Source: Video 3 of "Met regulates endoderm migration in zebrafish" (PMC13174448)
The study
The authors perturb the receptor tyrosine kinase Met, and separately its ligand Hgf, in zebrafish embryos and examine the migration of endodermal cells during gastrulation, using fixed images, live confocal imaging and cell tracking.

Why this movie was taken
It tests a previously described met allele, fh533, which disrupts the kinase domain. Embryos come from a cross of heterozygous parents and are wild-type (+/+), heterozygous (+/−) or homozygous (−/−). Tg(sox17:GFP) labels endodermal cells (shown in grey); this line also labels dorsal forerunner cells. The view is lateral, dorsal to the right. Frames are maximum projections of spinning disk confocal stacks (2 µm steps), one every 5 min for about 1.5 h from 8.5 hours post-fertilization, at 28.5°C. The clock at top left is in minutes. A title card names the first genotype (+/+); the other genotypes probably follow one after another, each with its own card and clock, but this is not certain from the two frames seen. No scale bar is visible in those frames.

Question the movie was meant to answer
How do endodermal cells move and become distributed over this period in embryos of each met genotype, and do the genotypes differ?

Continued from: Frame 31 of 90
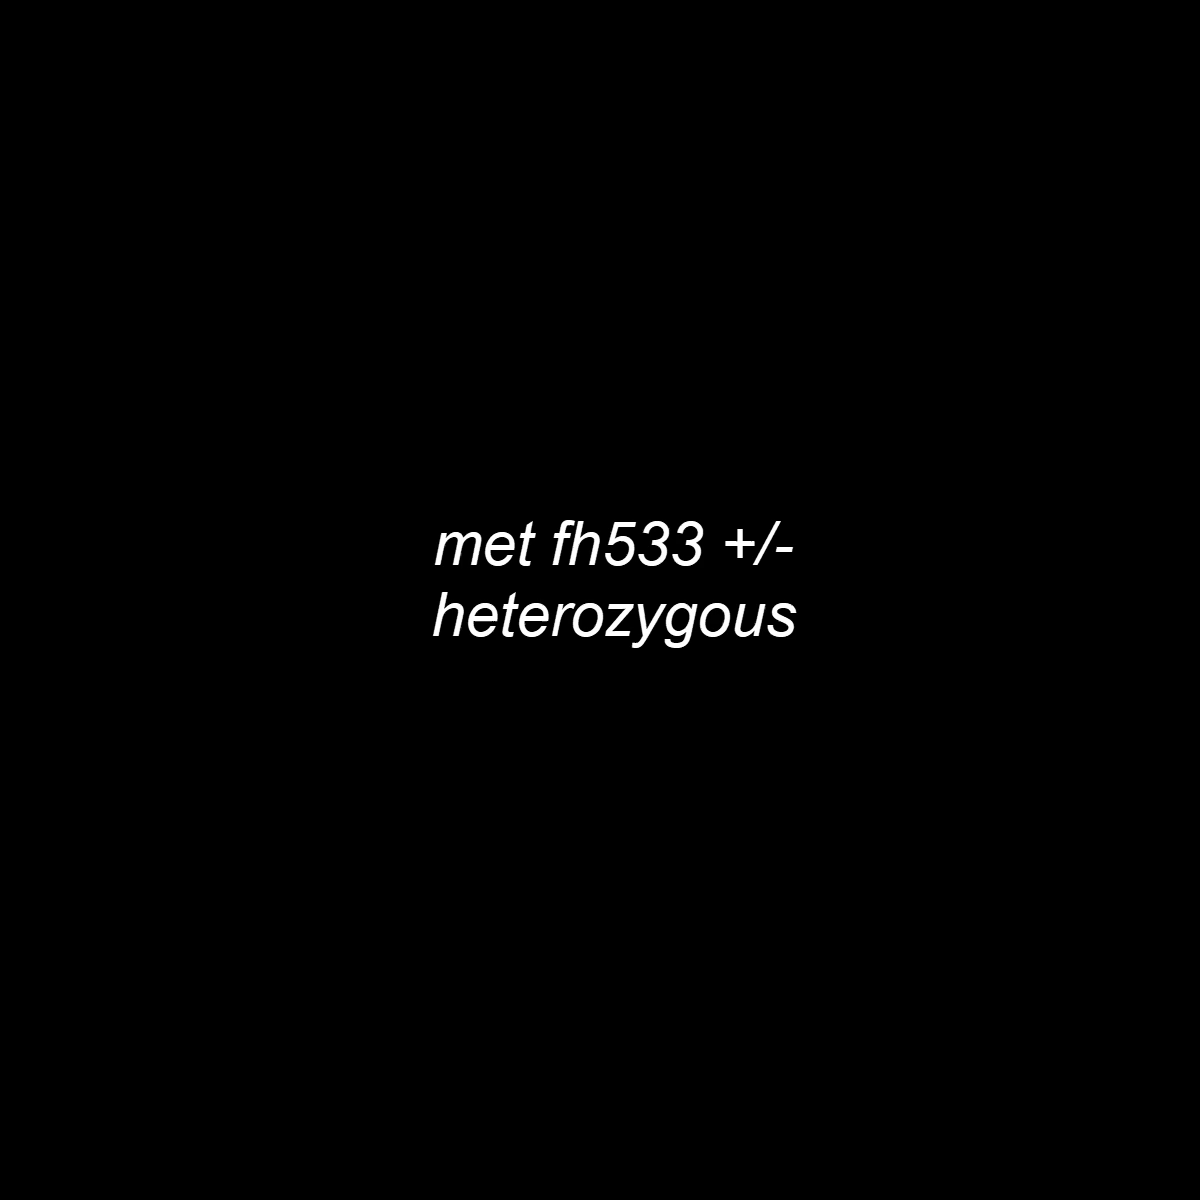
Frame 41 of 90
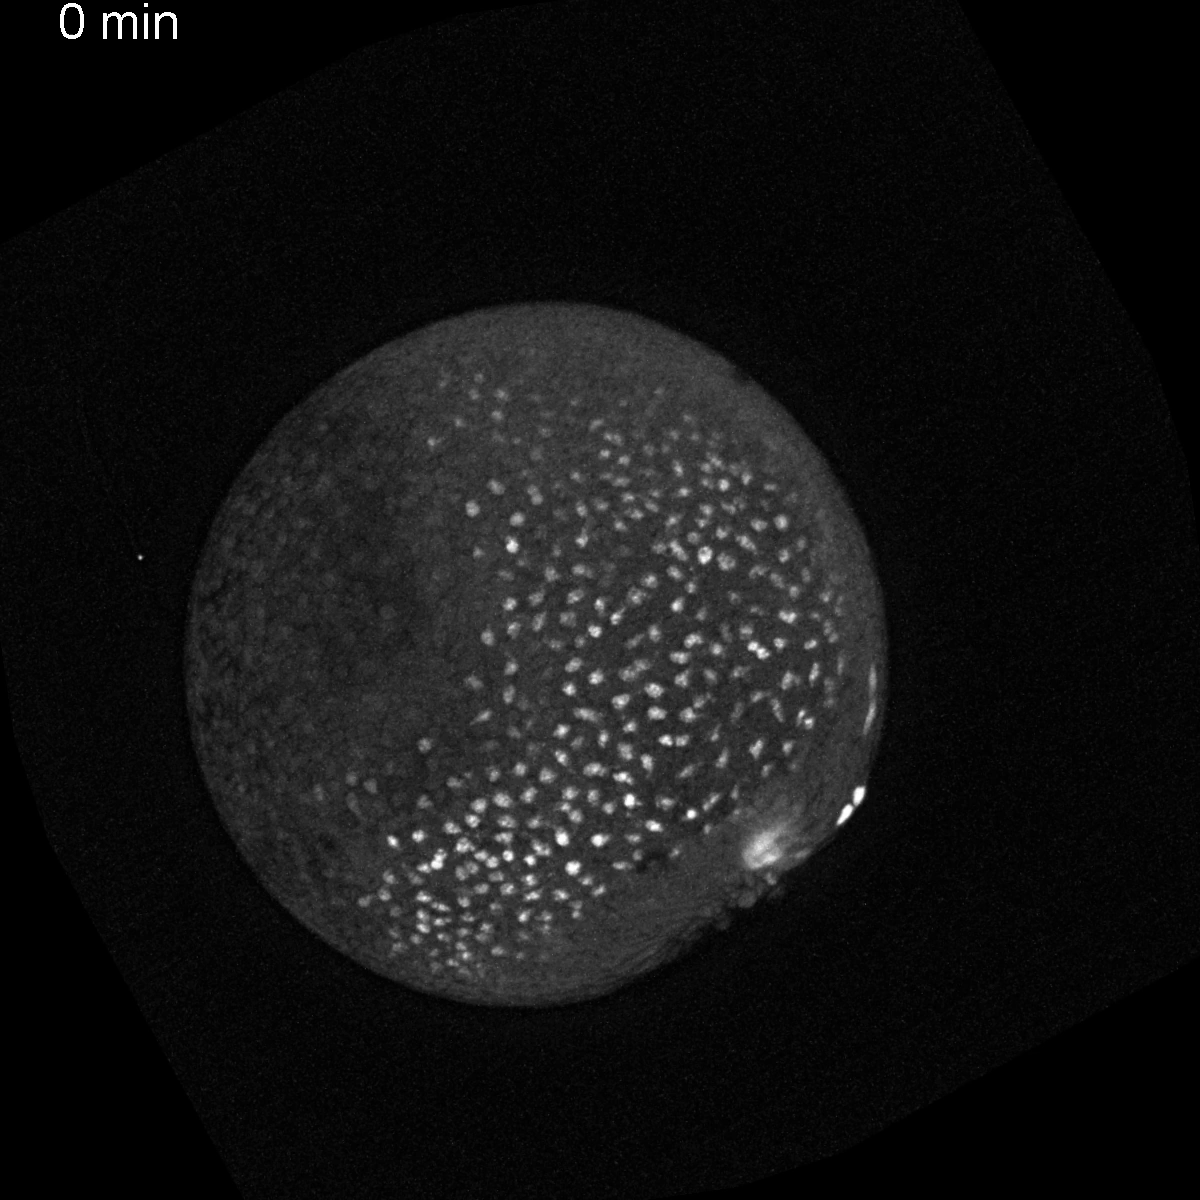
In the heterozygote, endodermal cells have also spread from the margin by the 0-minute start, so losing one intact copy of met has not prevented their specification or early dispersal. Most sox17:GFP cells are separate, and the population has the wild-type's lopsided layout: a broad dorsal and lateral field reaching toward the animal pole, crowding at the ventral margin and an empty ventral-animal region. In other embryos met transcript is near baseline at 6 hours, when endodermal migration has already begun (PMC13344959), so this early phase probably does not rely much on Met.

Many cells are compact, while some near the dorsal-vegetal edge are elongated, mostly along the path toward the dorsal and animal sides. Whether they move that way needs later frames.

The diffuse patch at the dorsal margin is again probably the forerunner cluster. Two very bright, flattened cells lie just beyond it at the dorsal edge; they could be stray forerunners or surface-layer cells expressing GFP, and should not be counted as migrating endoderm without further evidence.

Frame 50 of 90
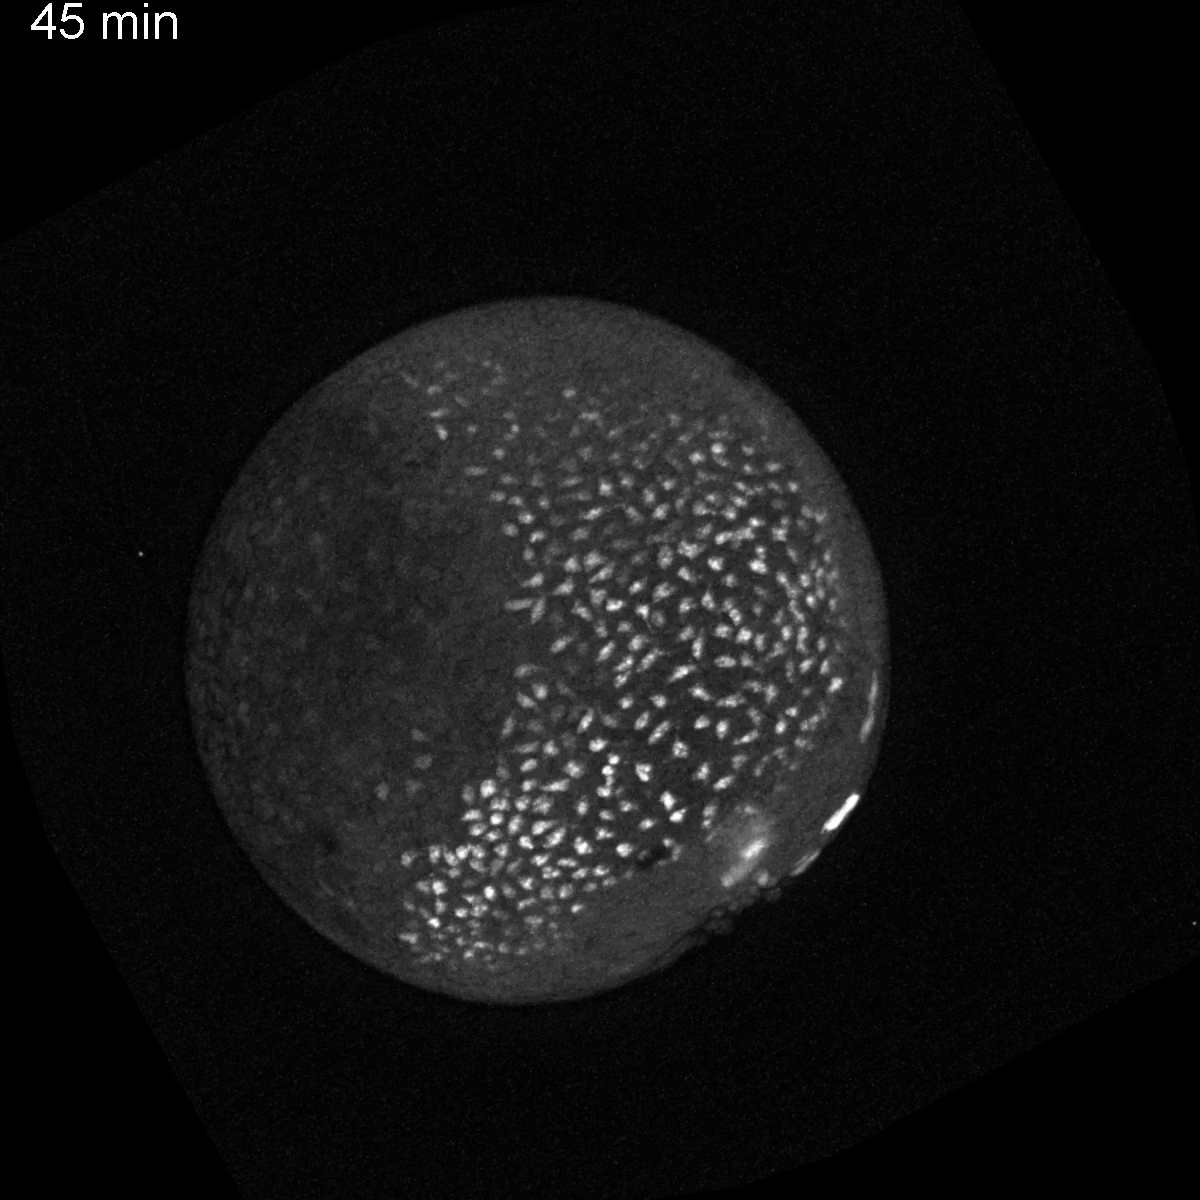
Endodermal cells in the heterozygote change from slow, indirect wandering to dorsal convergence, so one intact copy of met supports the movement. For the first 25 minutes most mid-lateral cells drift dorsally at only about 0.2–0.5 µm/min with the same assumed size. In the next 20 minutes their paths straighten and they reach about 1 µm/min. In other embryos, endodermal migration becomes directional at around 80% epiboly (PMC13344959), and this switch may be what the cells are making. Cells near the ventral arm start earlier, so the ventral front advances by about a tenth of the embryo's diameter there but about half that mid-laterally. The wild type was already converging at 0 minutes; one embryo of each genotype cannot tell a dosage effect from a slightly younger stage.

Many initially compact cells are now elongated, often along the ventral–dorsal path in the lateral region, consistent with more directed migration. The field becomes denser and its ventral edge clearer. The ventral-marginal tip also creeps dorsally, while more cells occupy the animal end and a few lie slightly farther ventrally, so anterior spreading has begun.

The presumed forerunner cluster narrows into a streak, perhaps by rearranging or tilting out of view. The very bright flattened cells stay at the dorsal edge and do not join convergence, which supports leaving them out of the migrating endoderm.

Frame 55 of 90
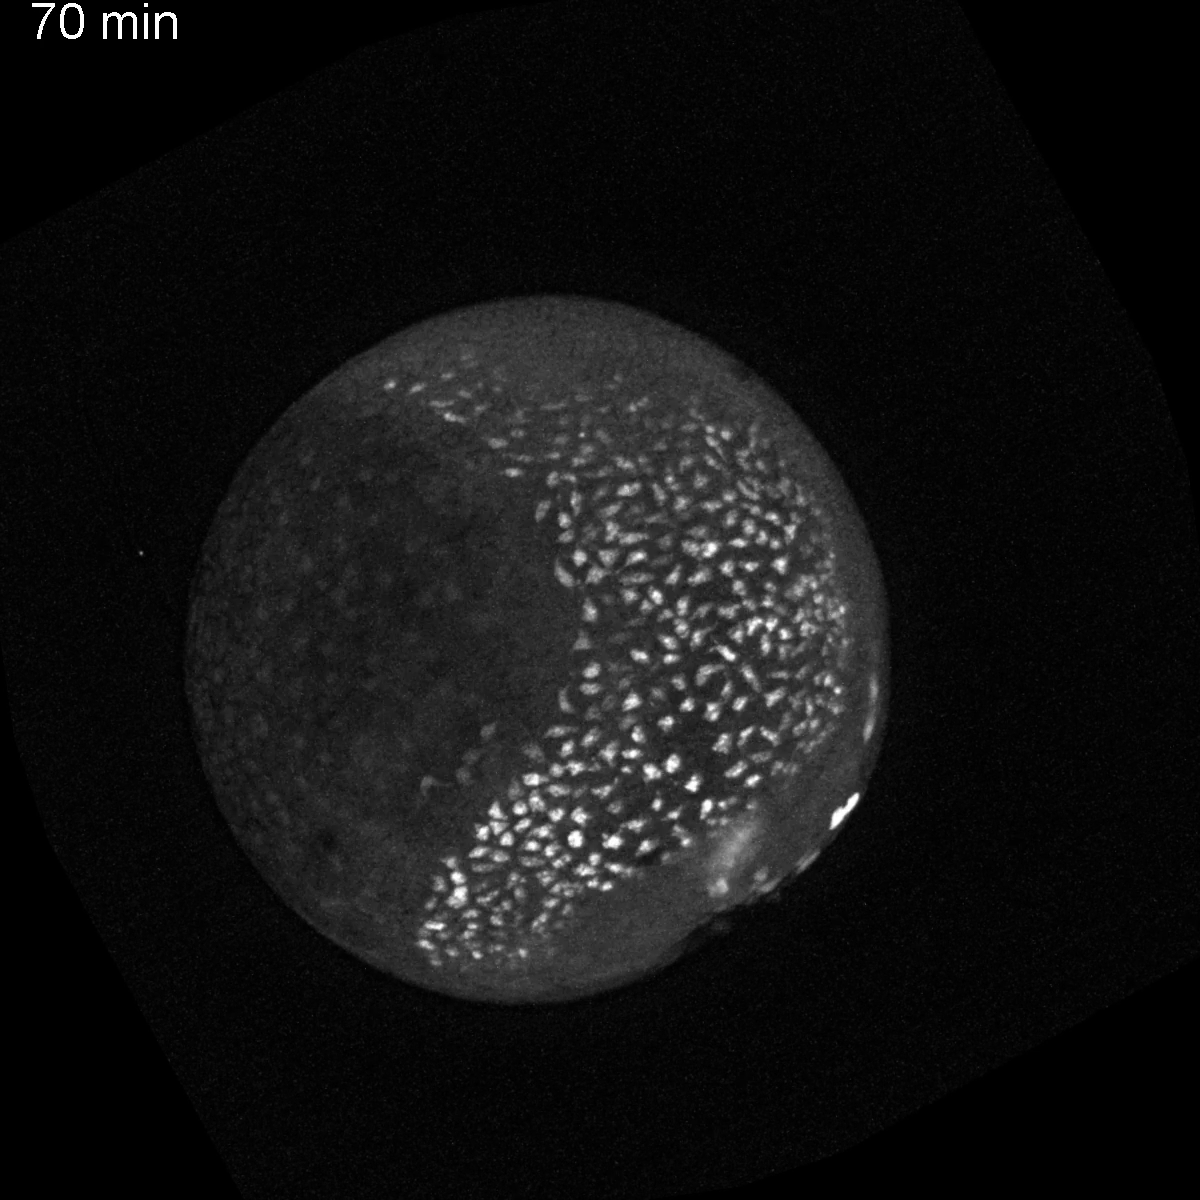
The heterozygote's endoderm now converges dorsally at about the wild-type pace. Its mid-lateral front, which lagged earlier, advances by roughly 8% of the embryo's diameter in 25 minutes, about 2 µm/min with the assumed size. The earlier slower rate therefore looks more like a local or timing difference than a lasting effect of losing one met copy. Because the dorsal border hardly shifts, the mid-lateral band narrows by nearly a fifth and its cells pack closer together.

Anterior cells extend modestly further ventrally, elongated along a thinner stream, so the second wild-type movement is also present. The ventral arm tapers while its tip creeps dorsally.

A few dim, irregularly shaped cells ventral to the front shift dorsally with it. They may be weakly expressing endoderm, or other cells carried by the same tissue movement; their curved, branched outlines suggest protrusions.

The presumed forerunner cluster dims and shifts slightly vegetally, as expected if it follows the advancing margin.

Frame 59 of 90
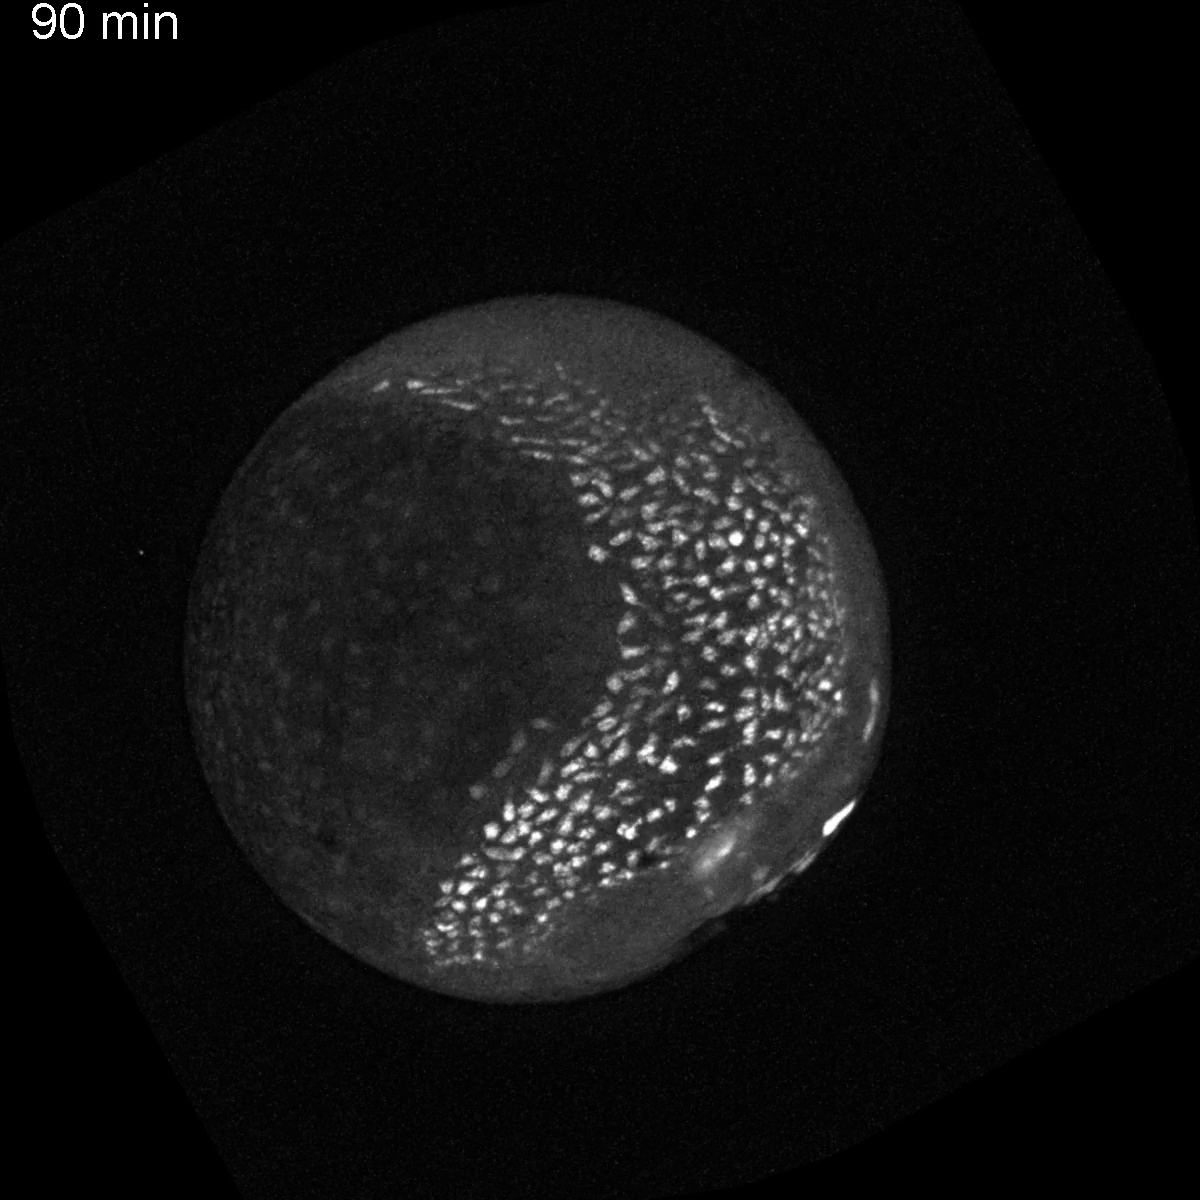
Endodermal cells in the heterozygote keep converging dorsally at about the wild-type pace. The mid-lateral front advances by roughly 6% of the embryo's diameter in 20 minutes, about 2 µm/min with the assumed size. The dorsal border stays nearly fixed, so the band narrows by around a sixth and cells pack closer together while remaining mostly individual. By 90 minutes they form a crescent like the wild type's but somewhat broader, at roughly three tenths of the embryo's diameter against a quarter. Its slow first 25 minutes would explain that difference, and the matched pace now gives no clear sign that one intact copy of met is insufficient.

Anterior cells become strikingly thin and parallel along the stream, though its tip hardly advances. They may be crawling, being stretched by neighbouring tissue extension, or both. The ventral tip also stays near the margin.

The dim cells ventral to the front travel dorsally, become smoother and partly close the gap, which supports a shared movement but not an identity.

The presumed forerunner cluster shifts slightly vegetally and gains a compact, bright core, possibly gathering before Kupffer's vesicle forms.

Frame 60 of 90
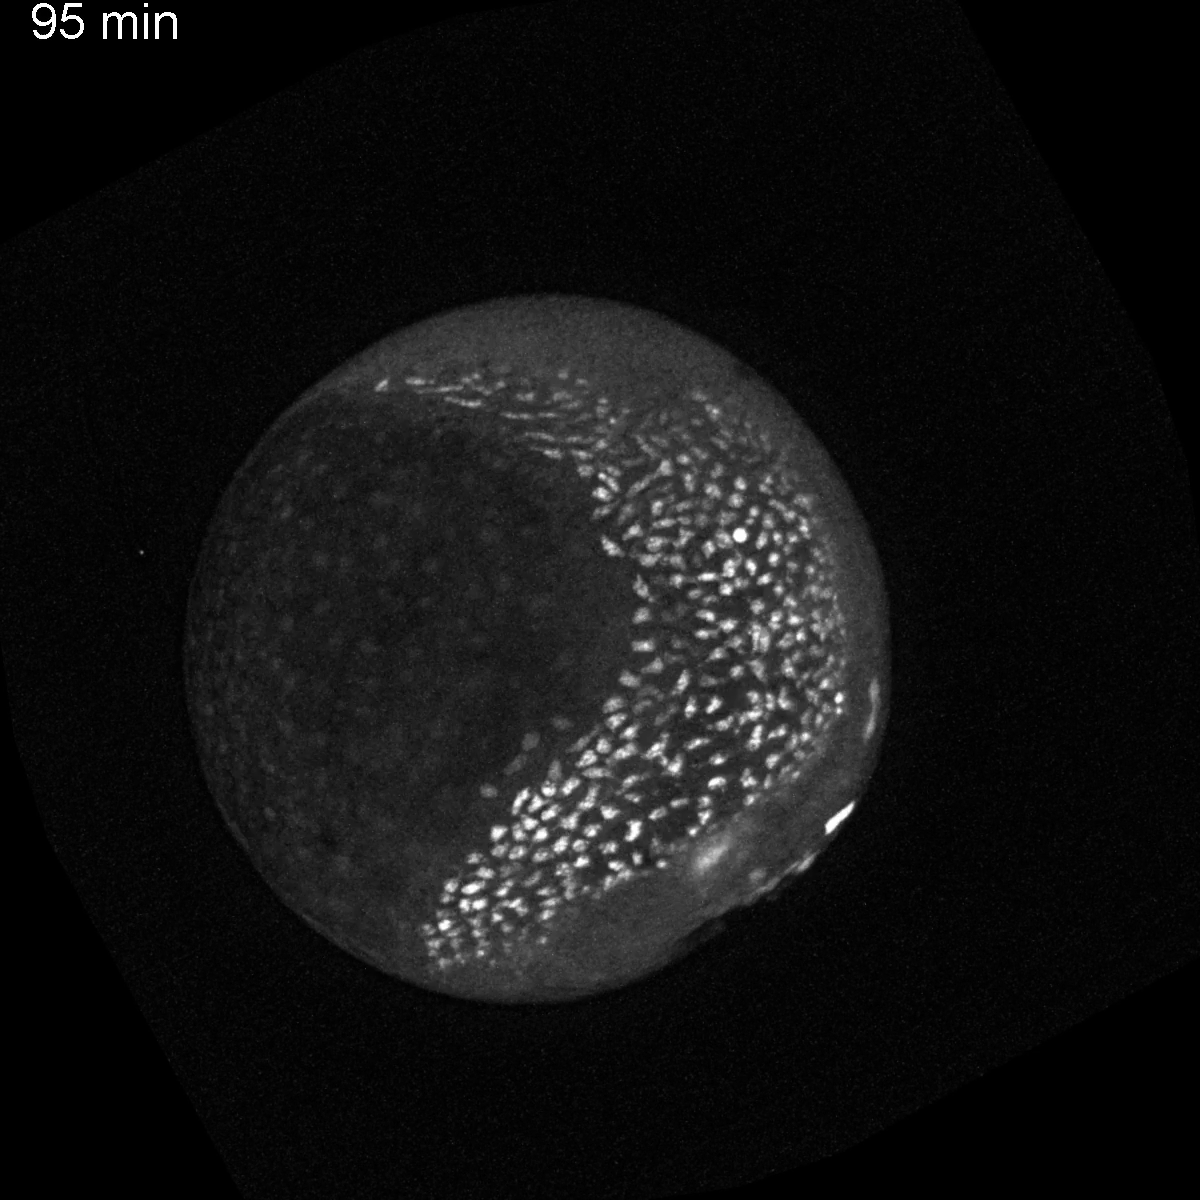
Endodermal cells in the heterozygote are still converging at 95 minutes, the time at which the wild-type sequence ended, so this embryo also shows no stopping point. Individual cells can be followed over these 5 minutes: mid-lateral front cells move dorsally by about 2% of the embryo's diameter, roughly 2–3 µm/min with the assumed size, although one interval is too short to show acceleration. A bright, rounded cell nearer the axis moves only about a third as far. This ventral-to-dorsal speed gradient explains the crowding, since trailing cells catch up with those ahead.

Front cells also shift slightly toward the animal pole, whereas the dim cells ventral to the front travel almost purely dorsally, at a similar pace. The flattened cells at the dorsal edge barely move, which argues against rotation. The anterior stream hardly advances.

The bright cell stays round without visibly splitting; it may be in mitosis, but death cannot be excluded.

